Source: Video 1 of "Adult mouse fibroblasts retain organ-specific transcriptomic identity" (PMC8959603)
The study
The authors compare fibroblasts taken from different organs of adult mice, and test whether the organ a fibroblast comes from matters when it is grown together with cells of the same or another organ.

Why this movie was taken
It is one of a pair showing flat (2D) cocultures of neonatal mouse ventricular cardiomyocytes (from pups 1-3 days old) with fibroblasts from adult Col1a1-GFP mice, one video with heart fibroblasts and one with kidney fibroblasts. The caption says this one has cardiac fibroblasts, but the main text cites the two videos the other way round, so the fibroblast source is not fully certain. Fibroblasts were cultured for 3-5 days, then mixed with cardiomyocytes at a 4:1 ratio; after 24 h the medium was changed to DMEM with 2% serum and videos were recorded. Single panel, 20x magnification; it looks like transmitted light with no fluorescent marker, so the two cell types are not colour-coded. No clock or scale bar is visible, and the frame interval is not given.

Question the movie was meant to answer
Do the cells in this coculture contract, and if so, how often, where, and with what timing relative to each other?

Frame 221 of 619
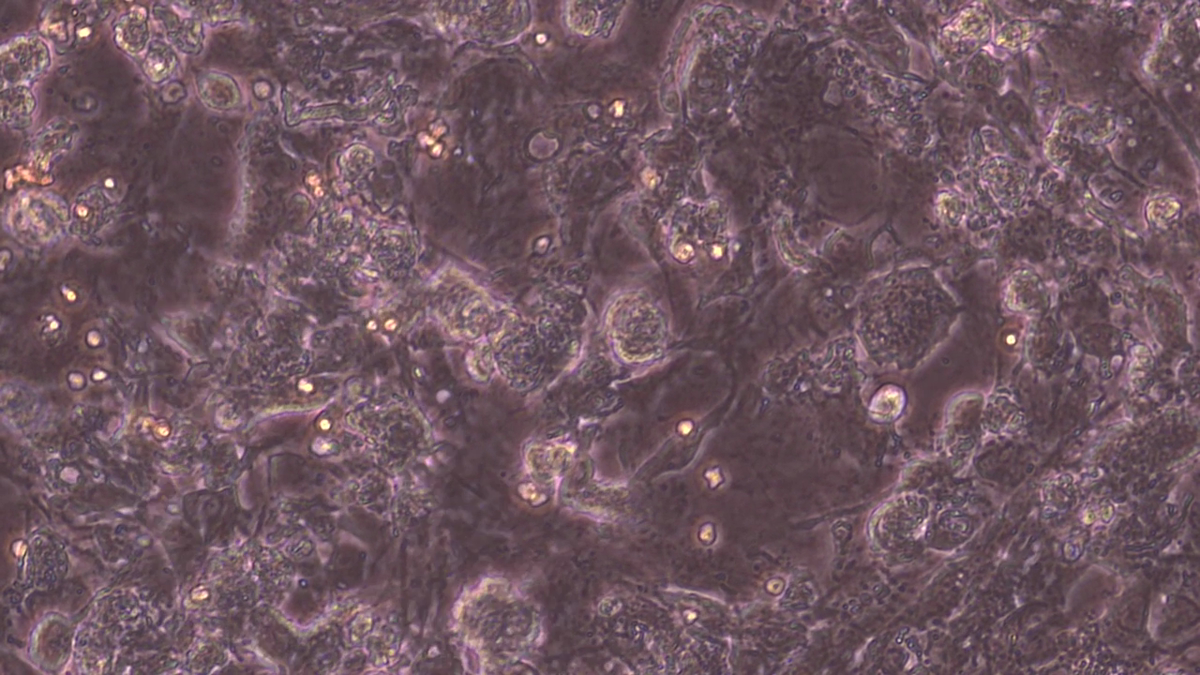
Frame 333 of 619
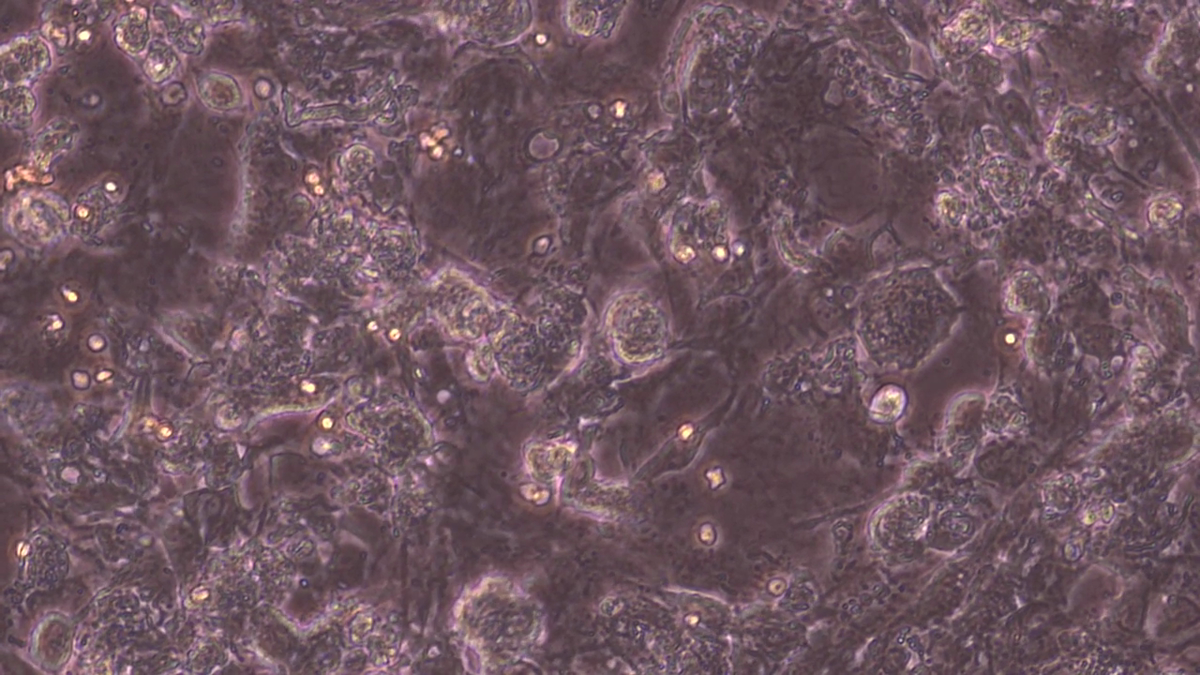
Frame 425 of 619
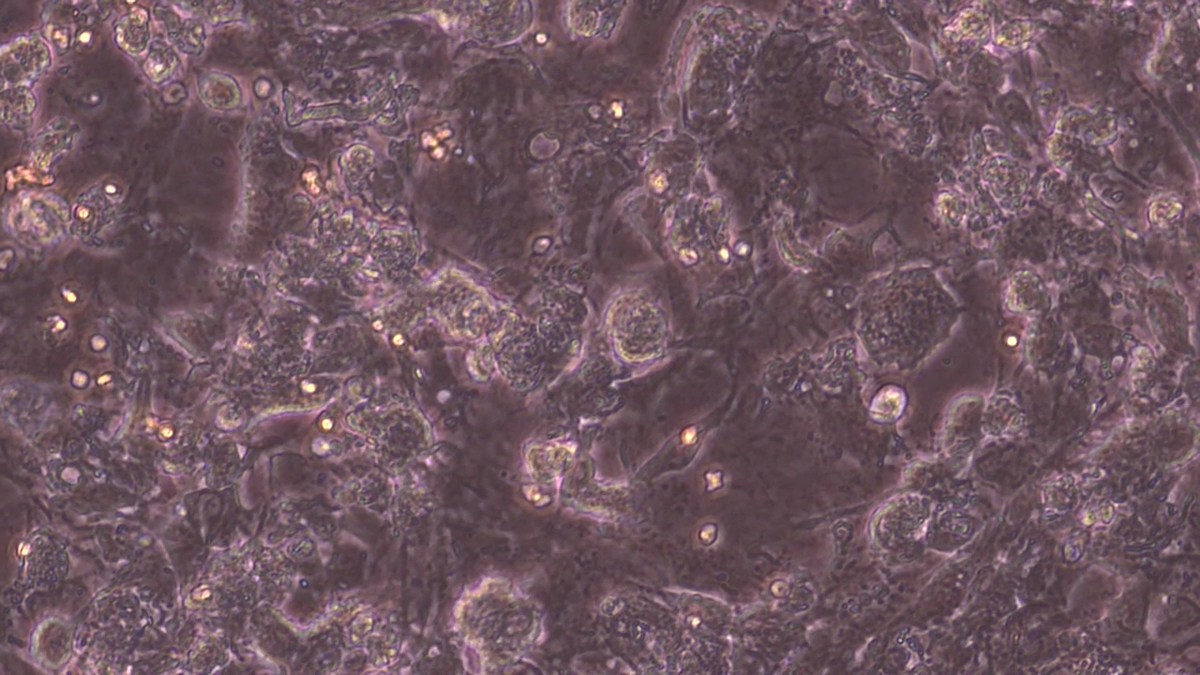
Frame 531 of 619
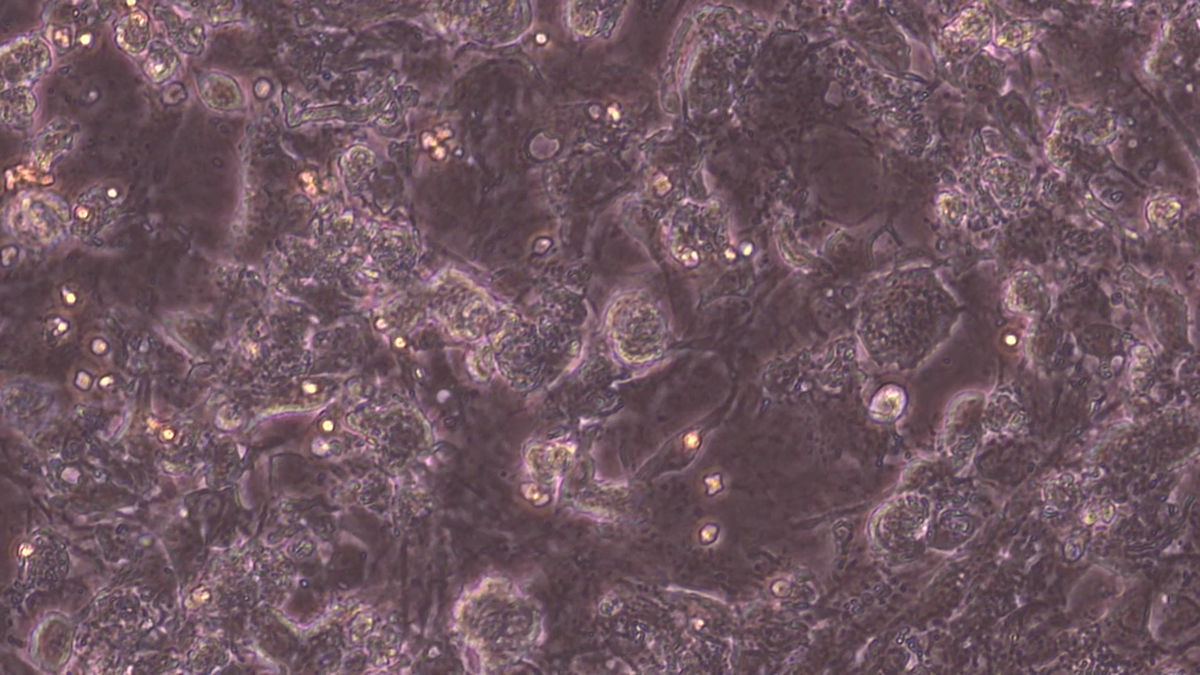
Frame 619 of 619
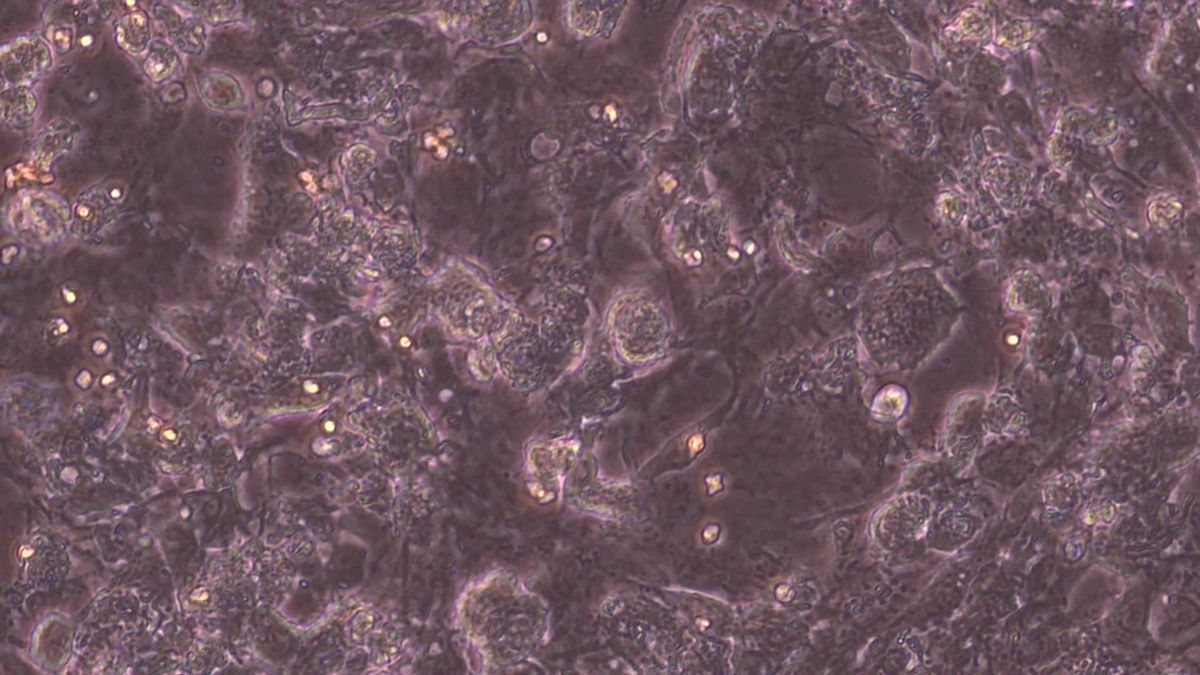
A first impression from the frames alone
The upper cluster follows better, and with a shorter lag, as the patch slows. Before about frame 220 the cluster answers few patch beats, about 6 to 8 frames late. Later it answers most of them, about 2 to 4 frames late, while the mean patch interval lengthens from 13.9 to 15.0 frames. It misses the early beat near 519. Rate-dependent conduction block is established in heart tissue: a longer interval gives a poorly excitable border time to recover. A small slowing across a recovery threshold could therefore switch the cluster from partial to nearly 1:1 following without any new junctions. Growing gap-junction coupling or mutual pacemaker entrainment are alternatives. The missed beat near 415 shows that interval alone may not decide the outcome.

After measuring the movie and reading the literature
Beating clump keeps time with another region
In one culture of heart cells, a beating clump seemed to follow its left neighbour better as that neighbour slowed, but all 26 beats of another region on the right were paired with a beat of the clump, so the change fits that region becoming active rather than the left one slowing; what triggers what was not tested.

First, the limits. No pacing, voltage, calcium or coupling test can be run here. The comparison movie does not beat. This is one culture, one movie, sampled every two frames, and only motion is seen.

The first reader proposed that a beating cluster followed its neighbouring patch better because the patch slowed and a poorly excitable border had time to recover. Better following is real: 7 of 15 patch beats before frame 207, 5 of 8 to 300, 12 of 13 to 508. It then falls to 2 of 4. Early lags are 1 to 6 frames, not 6 to 8, and their later shortening is not significant.

The proposed cause is not supported. The cluster becomes regular near frame 224, when patch intervals are no longer than before (p=0.30). Clear slowing comes after 300 (p=0.0017). The preceding interval does not significantly separate answered from missed beats, and the three shortest intervals were answered. In its favour, 9 of 9 beats after the longest intervals were answered, and the samples are small.

A region on the right tells the outcomes apart better. It beats 4 times before frame 222 and 22 times after. All 26 beats pair with a cluster beat, against about 7 by chance. Patch beats with a right-side beat were answered 26 of 26 times; the rest 3 of 17. Later cluster timing follows the right side with weight 0.90 (0.61 to 1.12), where zero would mean the patch alone. This test replaces an earlier correlation that was inflated by a shared term. After frame 270 the cluster moves after the right side in 19 of 19 beats.

Which region drives which is less clear. In the later part the right side clearly leads the patch in 5 of 22 beats, the patch is earlier in 5, and 12 are tied within one sampling step. Early, the patch leads 3 of 4. Within the cluster, left and right edges move first equally often, 3 and 3 of 22. So the cluster and right side are best read as parts of one network that becomes regularly active partway through. A recovery limit between patch and that network remains possible (AUC 0.86 and 0.95, partly circular).

The paper reports only mean rate and a synchronous syncytium. Cardiomyocytes joined through fibroblasts are already known to lose and regain synchrony (PMC3123623). What is left is one more instance, which qualifies the word 'synchronism' for this movie only.

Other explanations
1. Rate-dependent block relieved by patch slowing (first reader). For: 9/9 answered after intervals above 16.2; slowing at 300-508 is real (p=0.0017) and coincides with 12/13; 518 and 542 fail after short intervals. Against: interval does not separate answered from failed beats (AUC 0.38, p=0.47 early, n=16; 0.68, p=0.25 late, n=26; low power); regular beating starts before the slowing; the three shortest intervals (8.7, 9.9, 10.1) were answered, each with the right side first (by 0.8 frames, within error, in one; bottom right by 4.1). As sole cause 0.07.
2. Recovery limit on a slow path from patch to the whole top/right network. For: time since the cluster's last twitch separates outcomes (AUC 0.86, 0.95); patch leads early; roughly 2:1 again at 509-560. Against: partly circular; three early failures near 23 frames, success at 14.9. As a contributor 0.5; not excluded.
3. Growing coupling between patch and cluster. Against: following drops to 2/4 at 509-570. Coupling not measured. 0.07.
4. Mutual entrainment of patch and right side. For: 12/22 late beats within 2 frames, with leads both ways. Compatible with the best explanation. 0.6.
5. Passive pull or video artefact. Against: tugs are 0.2-0.3 of twitch size; right side nearly still in most early patch beats; duplicates hit all regions alike. 0.03.

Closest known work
Nearest: PMC3123623 (opened): cardiomyocytes joined through fibroblasts synchronise, lose synchrony and regain it, with no correlation between neighbouring periods and more delay per fibroblast. Same: intermittent synchrony. Differs: defined chains on a chip, not regions of a sheet.
PMC8178324 (opened): two joined cardiomyocyte clusters synchronise to an interval longer than either alone. Could fit the patch slowing after 300. Differs: human stem-cell clusters.
PMC4452796 (opened): rat monolayers with up to several activation sites in a 30 s recording. Differs: substrate study.
PMC6438583 (abstract only): conduction with many non-conducting cells.
Left as new: only this instance, one movie with adult cardiac fibroblasts (by caption), in which regions of a sheet called synchronous lock and unlock.

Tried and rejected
Patch interval as predictor of response or lag: no significant relation, small n. Shorter lag as a separate result: p=0.17. r=0.92 as evidence: replaced because of the shared term. Faster patch at 207-299: p=0.30, dropped; only 'not slower' is kept. Entry side within the cluster: unresolved. Right side as sole driver or full takeover: narrowed, 5/22 against 5/22. Video 2: no beats. Timing finer than 2 frames: not available.

